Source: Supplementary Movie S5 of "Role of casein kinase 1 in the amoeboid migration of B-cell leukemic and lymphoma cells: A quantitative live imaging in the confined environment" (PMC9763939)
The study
The authors confine human B-cell leukemia and lymphoma cells between the bottom of a dish and an agarose gel, film them live, and measure cell behaviour with open-source tracking software, with and without inhibitors, chemokines or an adhesion molecule.

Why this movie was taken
It illustrates the tracking method. One field is shown in a transmitted-light channel (grey, for checking the cells by eye); nuclei stained with Hoechst 33342 are blue, and the software (TrackMate in FIJI) follows the centre of each nucleus. Tracks are drawn in yellow-orange to red; the meaning of the shades is not stated. The overlays are absent in the first frame and present in the last. The caption names neither cell line nor treatment. Widefield microscope, 10x objective. The printed clock runs from 00:00 to 19:50, read as minutes:seconds although labelled "s"; the interval is probably 10 s, and sequences may repeat. Scale bar 50 µm.

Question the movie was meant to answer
Can individual confined cells be followed automatically by their nuclei, and what paths, if any, do they take?

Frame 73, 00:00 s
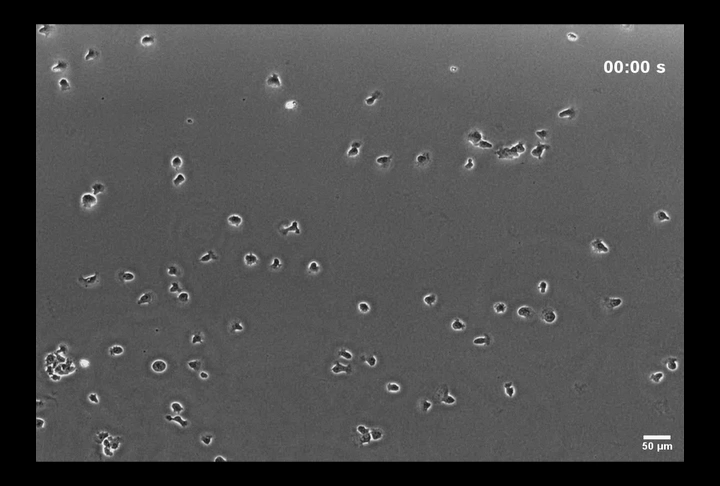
These are MEC-1 cells, named on the movie's title card, a human line derived from chronic lymphocytic leukemia (PMC6429822), squeezed between the dish and an agarose gel. Lymphocytes adhere weakly, so in other work they crawl through tight spaces in the amoeboid way: actin polymerisation or pressure-driven blebs push the front out, myosin II contracts the cortex and pulls in the rear, and friction against the confining surfaces turns that shape change into movement. The nucleus, the largest and stiffest organelle, is carried along, so its centre can stand in for the cell's position. The movie tests whether Hoechst-stained nuclei can be followed cell by cell and what paths they reveal; the wider study asks how casein kinase 1 affects this motility, but no treatment is stated here.

At the start, most cells lie singly, well spaced for tracking, while a few tight clusters may make nuclei harder to separate. Many cells have already broken symmetry, with a compact body and a thin, ragged protrusion or narrow neck, as expected of cells with a front and rear; others remain round or oval, probably unpolarised. Two or three uniformly bright, featureless bodies are perhaps dying cells or remnants. Protrusions point in various directions, suggesting no shared guidance, but one frame cannot show which cells are moving.

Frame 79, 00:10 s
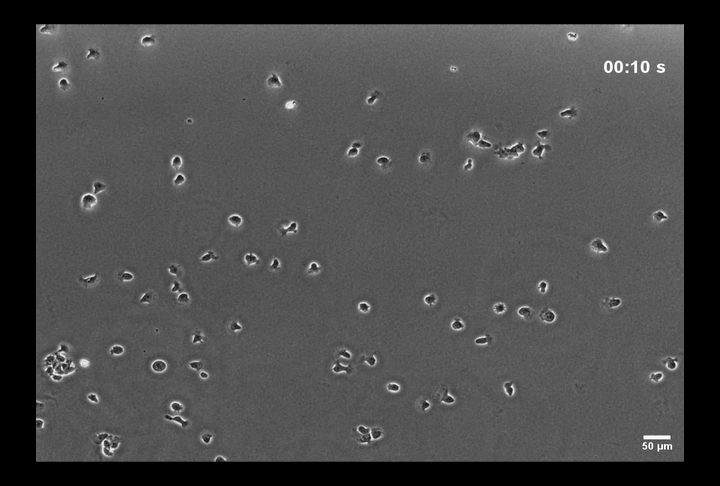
The cortex of these cells is remodelling within seconds, while most cell bodies have barely moved. In 10 s, the cell near the right edge changes from a body with one lateral protrusion to a more pointed, diamond-like outline, a three-lobed cell left of centre draws in part of its outline, and one nearly smooth round cell in the centre becomes scalloped. Changes this fast fit local actin protrusion or pressure-driven blebbing balanced by myosin-based contraction, though contour alone cannot separate these.

A few cells also shift by a few micrometres, in differing directions, while nearby specks stay put, so the stage is not drifting. That is only a fraction of a cell length, and a protrusion moving the outline could mimic it; nuclear centres, not yet overlaid, would help decide. The smooth round cell at lower left and the bright cells look unchanged, so activity differs between cells.

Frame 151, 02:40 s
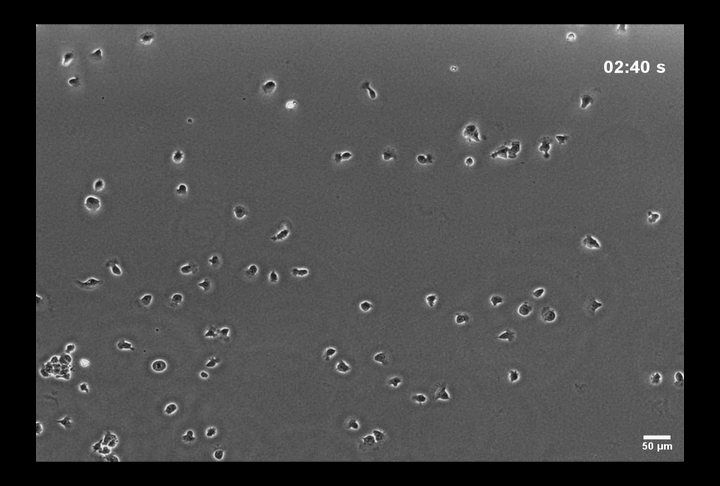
Many of these B cells are truly crawling: displacement now exceeds protrusion movement, so the small shifts seen earlier were probably the start of locomotion. Over 2.5 min one cell right of centre and another near the upper right each advance about 40 µm, somewhat more than their own polarised length, at roughly 16 µm/min. Both keep the same layout as they go: a thin, ragged sheet spreads ahead and a smooth, narrow point trails. That is a working front and rear, and the sheet is probably actin-driven, although its edge is reshaped all the way. The long dumbbell-shaped cell at lower left draws in by about 01:00 and moves off as a compact, lobed body, which fits myosin-driven retraction of its rear.

Cells head in different directions, arguing against shared guidance across the field. Contacts can be brief: two cells left of centre press together and then part, another pair has just converged, and one cell leaves the small group at the bottom.

Remodelling does not guarantee travel, since several cells change outline but stay put, perhaps lacking stable polarity or traction. The bright bodies remain immobile and may be dead. The smooth round cell at lower left is also immobile, but a short, dark bar has become clear at its centre, so it may be rounded for division rather than inactive.

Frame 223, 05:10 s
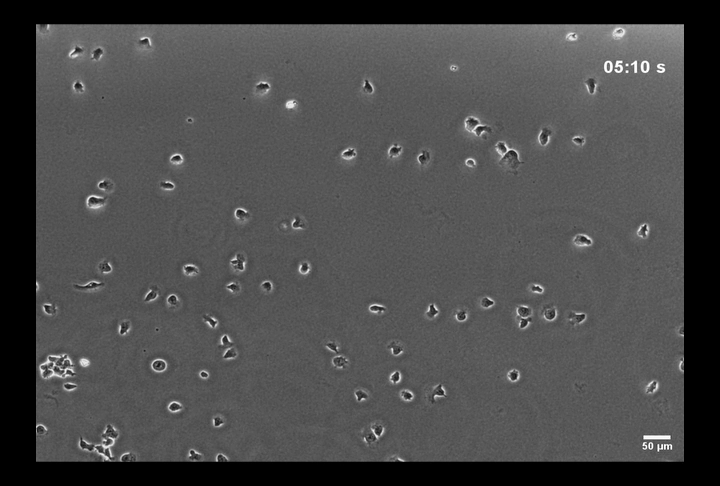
The cells keep crawling at a sustained pace, so polarity in the motile ones lasts for minutes. A triangular cell right of centre travels about 40 µm, steadily rather than in one jump, and ends against a large round cell that barely moves. The angular cell to its right covers a similar distance in a different direction, its ragged sheet still leading and its point trailing. Both average roughly 16 µm/min, matching the faster cells before, while others manage only half that. Repeated reshaping of the front during net advance fits protrusion coupled to cortical contraction, though neither actin nor myosin is visible.

The upper-right clump resolves into a compact body and a larger one with a broad, thin fan, probably an actin-rich lamella, that hardly travels; spreading is evidently not locomotion. These two stay in contact. In the pair beside them, a smaller cell draws partly away from its large partner, and the bottom cluster loosens, so at least some contacts are weak. The left cluster stays together, and the bright bodies remain immobile. So does the smooth round cell, but the dark bar at its centre tilts by about 05:00, a sign of life inside it.

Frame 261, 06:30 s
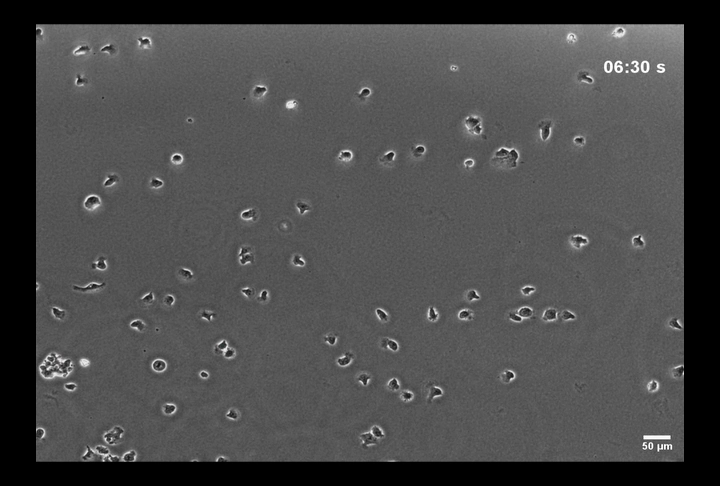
Individual B cells keep crawling while polarity is lost or rearranged in others. Over 80 s, a small angular cell left of centre advances nearly 30 µm in a fairly even glide until it sits beside a neighbour that also moves toward it. Another near the bottom left covers a similar distance in a different direction. Both average a little over 20 µm/min, faster than the earlier cells; such steadiness suggests continuous protrusion and contraction rather than discrete jumps, though the motors are not visible.

Near the left edge, a large oval cell rounds up almost in place, as does a smaller lens-shaped one, probably through uniform cortical tension replacing a front-rear axis. The long, thin cell stays stretched yet goes nowhere, so elongation alone does not produce travel.

Contacts vary: right of centre, the smaller partner shifts around a nearly stationary large round cell. At upper right, the smaller cell that had partly drawn away from its large partner is pressed back against it, while the fan-shaped cell and its neighbour stay joined as the fan widens around them. These contacts are more persistent than the loosening seen earlier suggested, and such touching nuclei will test the tracker.

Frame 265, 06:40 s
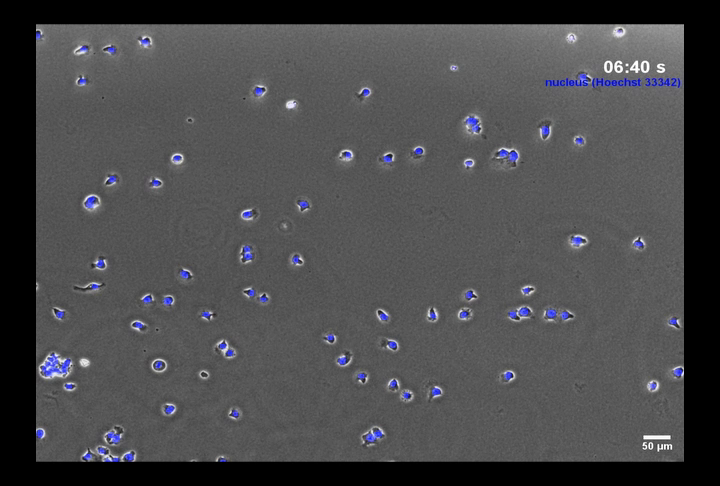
The nuclei of these B cells are now visible because the Hoechst channel has been added, not because their DNA changed. In the ten seconds since 06:30 the cells shift only a few micrometres and keep reshaping.

Most cells carry one compact nucleus in the thick body, while thin points and lobes contain none. The long, thin cell holds its nucleus toward one end, and the broad fan is also nucleus-free, consistent with a thin, actin-rich lamella. Protrusions can therefore extend or retract without directly moving the nuclear centre, making it a steadier readout of travel than the outline.

The compact pair left of centre contains two separate nuclei, probably two touching cells, but the left cluster's nuclei merge and will be hard to track. In the smooth round cell, Hoechst coincides with the dark central bar instead of filling a rounded nucleus. A bar of condensed DNA in a smooth, rounded cell is most likely a metaphase plate, so this cell has probably stopped crawling in order to divide; mitotic cells elsewhere round up by raising cortical tension (PMC7423972). The bright body beside the cluster and a small oval one show no clear Hoechst signal; they may be remnants without intact nuclei, so not every body is a trackable cell.

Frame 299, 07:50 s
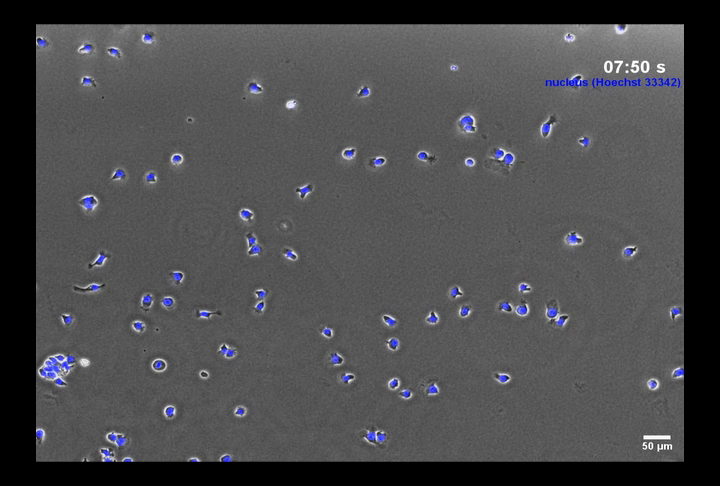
The B cells show that protrusion and nuclear transport can be separated. Below centre, one cell already holds out a broad, ragged lobe; over 40 s the lobe narrows to a knob-ended stalk nearly a body length long, and between 07:30 and 07:50 it is withdrawn, yet the nucleus shifts by only about 4 µm. That protrusion probably lacked traction, or cortical contraction overcame it. By contrast, the triangular cell above and left of centre carries its nucleus steadily about 25 µm in 70 s (roughly 20 µm/min) while its lobes are rearranged. This supports the nucleus as the steadier measure of travel.

Contacts remain changeable. In the compact pair left of centre, the cells stretch and their nuclei draw apart, strengthening the two-cell reading. Right of centre, a small cell leaves its large round neighbour, whereas another stays attached and swings around its partner. A crawling cell joins the underside of the left cluster, whose nuclei are now somewhat easier to distinguish, so my expectation of poor tracking there was too firm. The bright bodies remain inactive. The smooth round cell stays put too, but its DNA bar turns slowly, as expected of a living metaphase cell.

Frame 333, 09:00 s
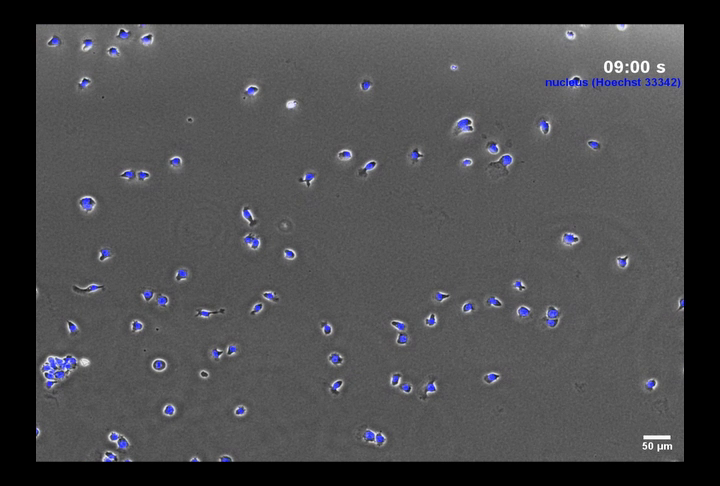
The moving B cells now show which end is which: in several, a narrow point trails while the nucleus travels nearer the front. One cell right of centre carries its nucleus almost 30 µm in 70 s, and its thin point stays behind. Another, in the upper centre, advances a similar way with a forked tail. Migrating T cells have an actin-rich lamellipodium in front and a contractile uropod behind (PMC2808253); these points are probably uropods. A cell near the upper centre shows the matching front, a broad, thin lobe ahead of a nucleus that moves the same way, more slowly.

The ends can exchange roles. The cell below centre that had just withdrawn its lobe moves off on the opposite side, its nucleus travelling nearly 20 µm, so the failed protrusion probably became the rear.

The small cell leaves its fan-shaped neighbour, confirming that the fan belongs to the cell that stays. The lower-left doublet splits into two nucleated cells by about 08:50, while other cells converge. The pair left of centre, which I saw drawing apart, closes up again, so that stretch did not lead to separation. The left cluster holds together.

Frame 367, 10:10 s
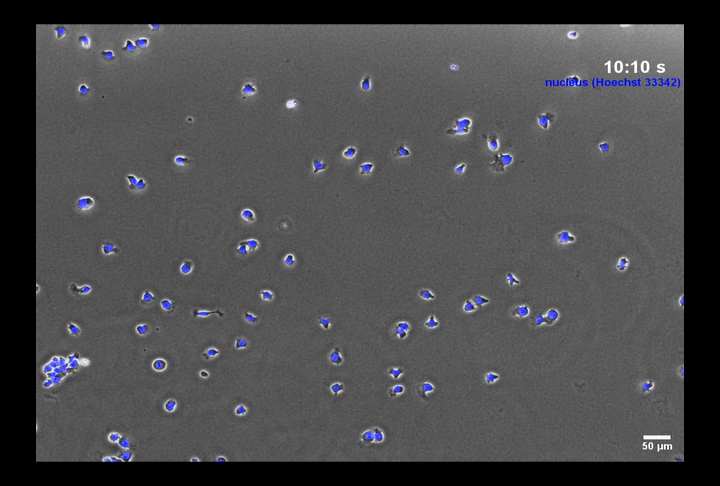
Front-rear polarity lasts in some of these B cells and collapses in others. The fork-tailed cell in the upper centre carries its nucleus about 26 µm further in 70 s (about 23 µm/min), and the cell right of centre with a trailing point advances almost as far. Both still move away from their points, strengthening the reading of these as rears, though one fork branch disappears.

By contrast, the tailed cell just above the compact pair left of centre withdraws its tail over about a minute and rounds up, its nucleus almost stationary. A long cell in the upper centre stays stretched until 09:50, then draws in its leading lobe within about 10 s, with little net travel. Cortical contraction probably shortens both, but without traction or a protruding front it need not propel the cell. The long, thin cell near the left edge finally shortens as well, and here the nucleus is drawn a little over 10 µm toward the extension, as if that end had a grip. The broad fan breaks into a smaller, ragged edge beside a nearly fixed nucleus, so that lamella was transient.

The pair at upper left closes up, as do two cells below centre, bringing nuclei close together; elsewhere neighbours separate.

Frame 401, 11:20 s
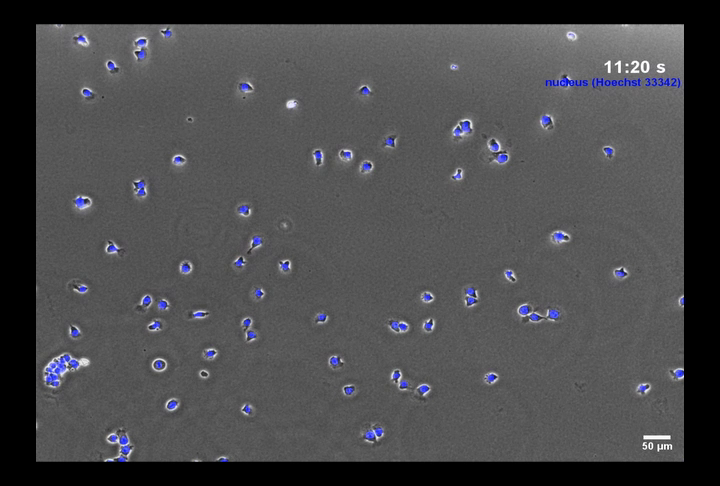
The contacts between these B cells give way or shift without stopping the cells' motility. In the compact pair left of centre, which had closed up after stretching, the partners now separate over this interval, and their nuclei draw apart from about 20 to 50 µm. The upper cell develops a thin tail pointing back toward its former neighbour, probably a rear still held by that contact or by the confining surfaces while its front advances. Right of centre, a small cell likewise draws out a thin thread as it leaves one large round cell and crawls against another.

Other doublets stay together but swivel: two right of centre turn from side by side to one above the other, and the pair below centre turns the opposite way. Such weak adhesion would let each cell keep its own polarity.

A second long cell, left of centre, holds out a knob-ended extension for minutes and then draws it in between 10:50 and 11:10. Its nucleus moves only about 5 µm, away from the extension, which is therefore probably a rear. The ragged fan also shrinks without moving its nucleus. Both fit cortical contraction with little propulsion. By contrast, one upper-centre cell carries its nucleus about 30 µm.

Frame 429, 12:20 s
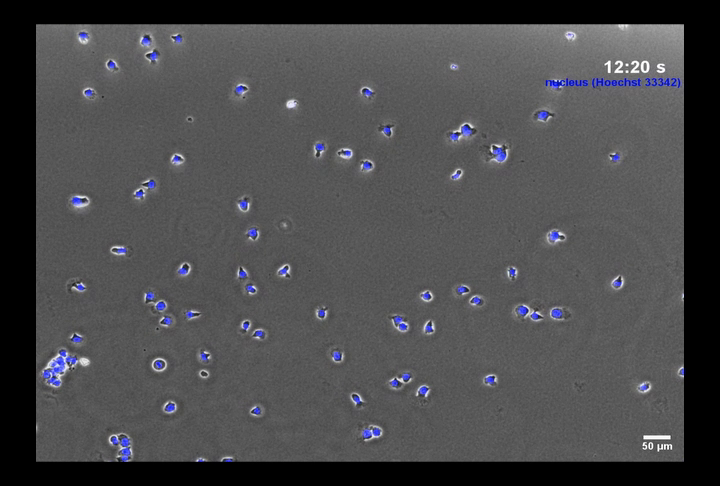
The rear end of a separating B cell lets go. The upper member of the parted pair left of centre draws its long tail to a stub between 11:30 and 11:50, while its nucleus moves about 15 µm away from the former partner. This supports the tail being a held rear, probably pulled in by myosin contraction once its grip failed. Right of centre, the thread behind the small cell is drawn in over the same seconds. The former partner of the first cell leaves too, with its point trailing, and nears another cell.

Contacts keep turning over. One of the doublets right of centre that had swivelled now comes apart, its nuclei going from about 17 to a little over 30 µm, and the pair farther left also splits. By contrast, a third crawling cell joins two neighbours above the smooth round cell, and the upper-right pair packs so tightly that its nuclei nearly merge, a hard case for tracking.

The smooth round cell's DNA bar swings through a few tens of degrees in this minute while the cell itself stays put. That fits a metaphase spindle turning inside a rounded cell; the chromosomes have not yet separated.

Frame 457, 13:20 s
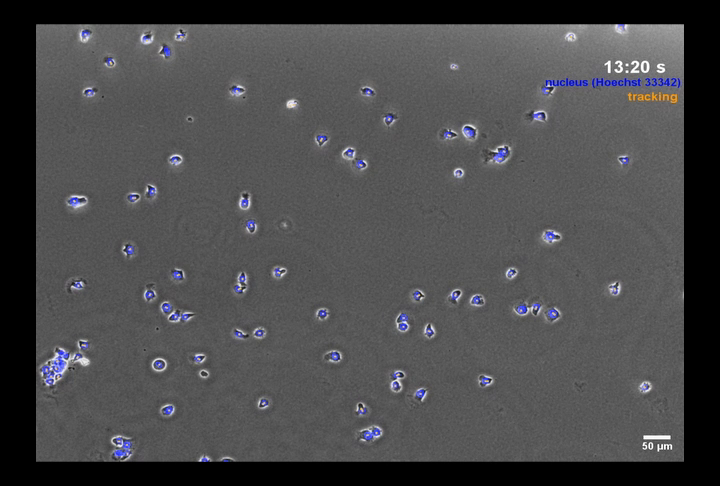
The same shortening of a cell body sometimes moves a B cell and sometimes does not. The stretched cell near the left edge draws in its rear between 12:30 and 12:50 while its nucleus advances about 15 µm toward the opposite end, leaving only a short trailing point. That fits cortical contraction pushing the nucleus forward against good traction. The small dumbbell-shaped cell at upper right shortens over about 40 s and is a smooth sphere by about 13:10, yet hardly moves, probably because it had no gripping front.

Contacts keep changing partners. Two cells in the upper centre approach until their nuclei are about 30 rather than 40 µm apart, and a left-of-centre pair comes into contact. At upper right one doublet parts, its nuclei going from roughly 25 to 36 µm, while the tightly packed pair below it stays together.

At 13:20 the software marks nuclear centres, with barely any path yet. Several separate marks fall within the left cluster, so its crowding does not prevent detection, although keeping those identities over time remains untested. The smooth round cell's DNA bar has tilted further but is still undivided.

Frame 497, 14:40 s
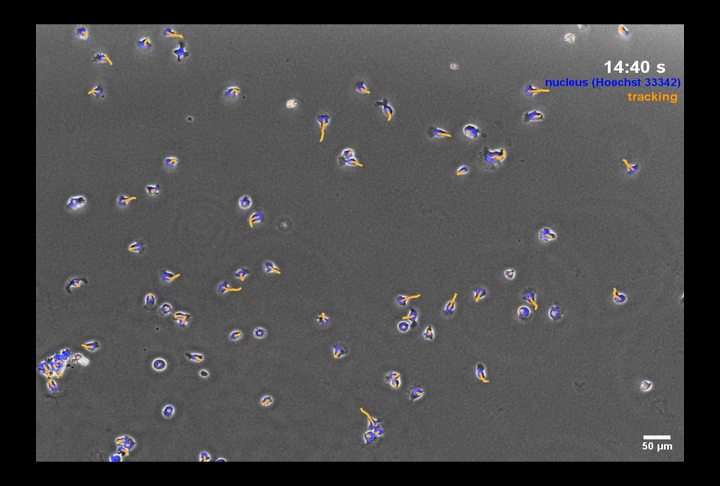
The B cells now show persistence directly, because each growing path records where a nucleus has been since about 13:20. The longest paths, roughly 30 to 38 µm in 80 s (up to about 28 µm/min), are nearly straight or gently curved; those of rounded cells are only dots or stubs. In the fast cell of the upper centre, a thin, ragged sheet lies ahead of the nucleus and its path trails behind, consistent with an actin-rich front pulling while the rear contracts. Many paths run toward the side with the large cluster but others oppose them, and inactive bodies stay put, so this is neither drift nor clear guidance.

The dumbbell-shaped cell that collapsed to a sphere repolarises, elongating and moving about 8 µm, so its rounding was a pause.

Contacts keep turning over: one left-of-centre pair parts, another in the upper centre closes up, and a crawling cell joins the doublet at the bottom.

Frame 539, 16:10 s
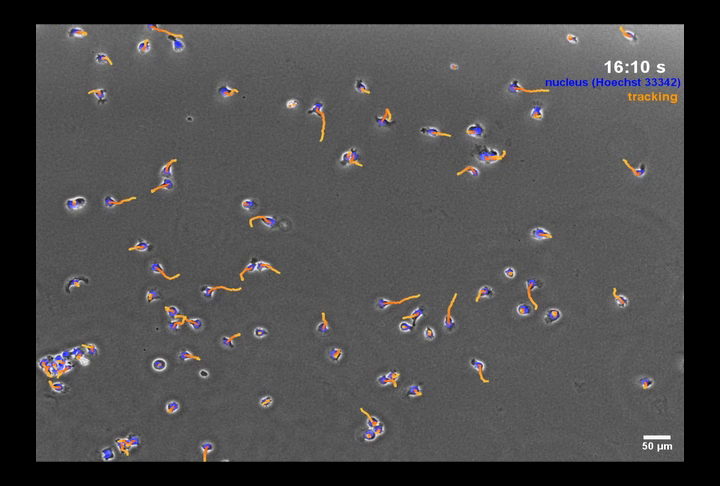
The crawling B cells keep their polarity for minutes, but contact or repolarisation can end a run. Two cells, right of upper centre and in the lower centre, each carry their nuclei a further 30 to 37 µm in 90 s, making nearly straight paths of 60 to 70 µm. The fast upper-centre cell instead slows to about 17 µm/min and veers as its front shifts sideways. To its right, another cell draws in its extended lobe between about 15:00 and 15:40; its nucleus stalls, begins to back away from the lobe by about 15:20, and then keeps going, folding the path into a hairpin. The old front was probably converted into a rear in place, with a new front forming opposite.

Left of centre, two cells meet head-on by about 15:50 and stay side by side, and two more converge above them. The cell that joined the bottom doublet has stopped, so contact can pause travel, contrary to my emphasis on uninterrupted motility. Yet a left-hand doublet separates.

A few nuclei still lack clear paths, and crowded paths overlap, so tracking is incomplete.

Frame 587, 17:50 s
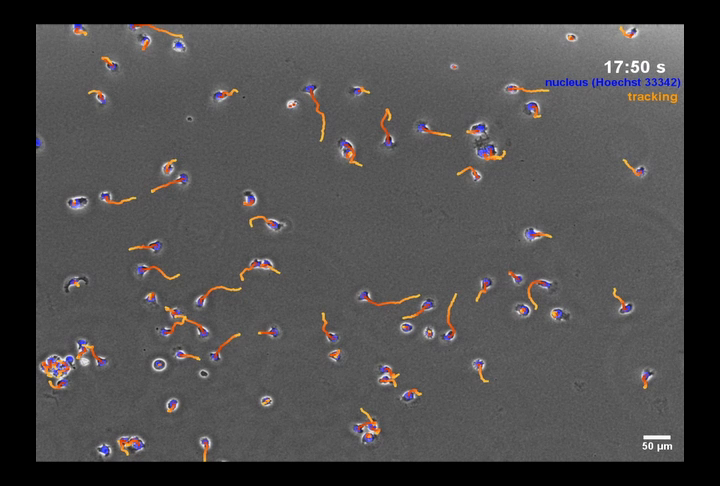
The motile B cells show that polarity can be rebuilt, steered or started afresh. The cell whose path made a hairpin now runs steadily in its new direction, its nucleus travelling about 40 µm in 100 s (roughly 25 µm/min), so the reversal established a working front and rear. Right of centre, another cell bends its path through about a right angle without rounding up, probably by shifting protrusion along one side of its front.

Two compact cells break symmetry. One left of centre becomes oval by about 16:30 and is under way by 17:00, its nucleus advancing about 26 µm by the end. One right of centre stretches by about 16:50, and its nucleus sets off from about 17:10. Roundness was therefore a resting state for them, unlike the smooth round cell, which is probably rounded for mitosis and stays put.

The upper-right doublet raises a ragged sheet toward its neighbour with only modest nuclear travel, again separating spreading from locomotion. Cells at the edge of the left cluster crawl outward, one by about 30 µm, so that cluster is less cohesive than I suggested. The head-on pair remains joined, although one member pushes out a knobbed lobe sideways and withdraws it between 17:30 and 17:50, so contact does not silence the cortex.

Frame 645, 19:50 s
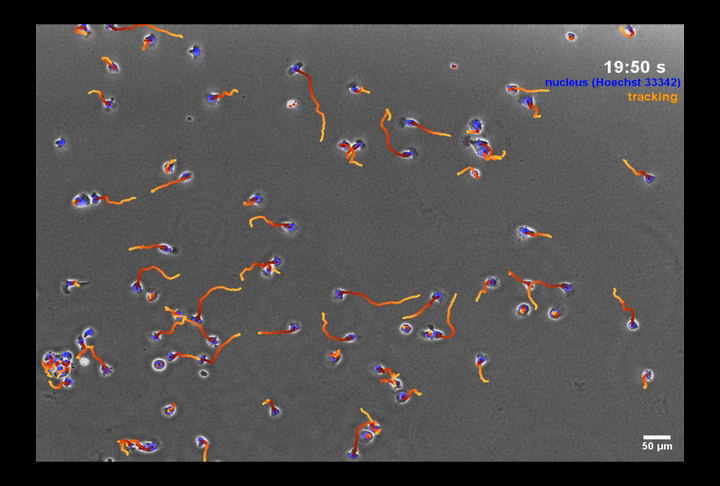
The motile B cells steer and pause, yet keep travelling for minutes, so by the end their paths describe persistent wandering without a common direction: among the 47 nuclei displaced by more than 20 µm since 13:20, headings almost cancel out. One central cell carries its nucleus about 45 µm further in 2 min, at the same 23 µm/min or so that built its nearly 150 µm path. The former hairpin cell swings sideways while still crawling, and two lower-centre cells turn sharply. Such turns without stopping probably mean that protrusion shifts along the front while the rear keeps contracting.

One of those turning cells ends against a stationary round cell, which sprouts lobes of its own by 19:40, whereas a member of the bottom group crawls nearly 50 µm away, so contact pauses cells without trapping them all. A small round cell near the bottom elongates at about 18:20 and sets off, but the smooth round cell, probably in metaphase, neither moves nor divides.

Nuclei thus reveal individual paths, but not completely: a cell that enters at the left edge travels nearly 40 µm with no path, perhaps excluded by the tracking rules.

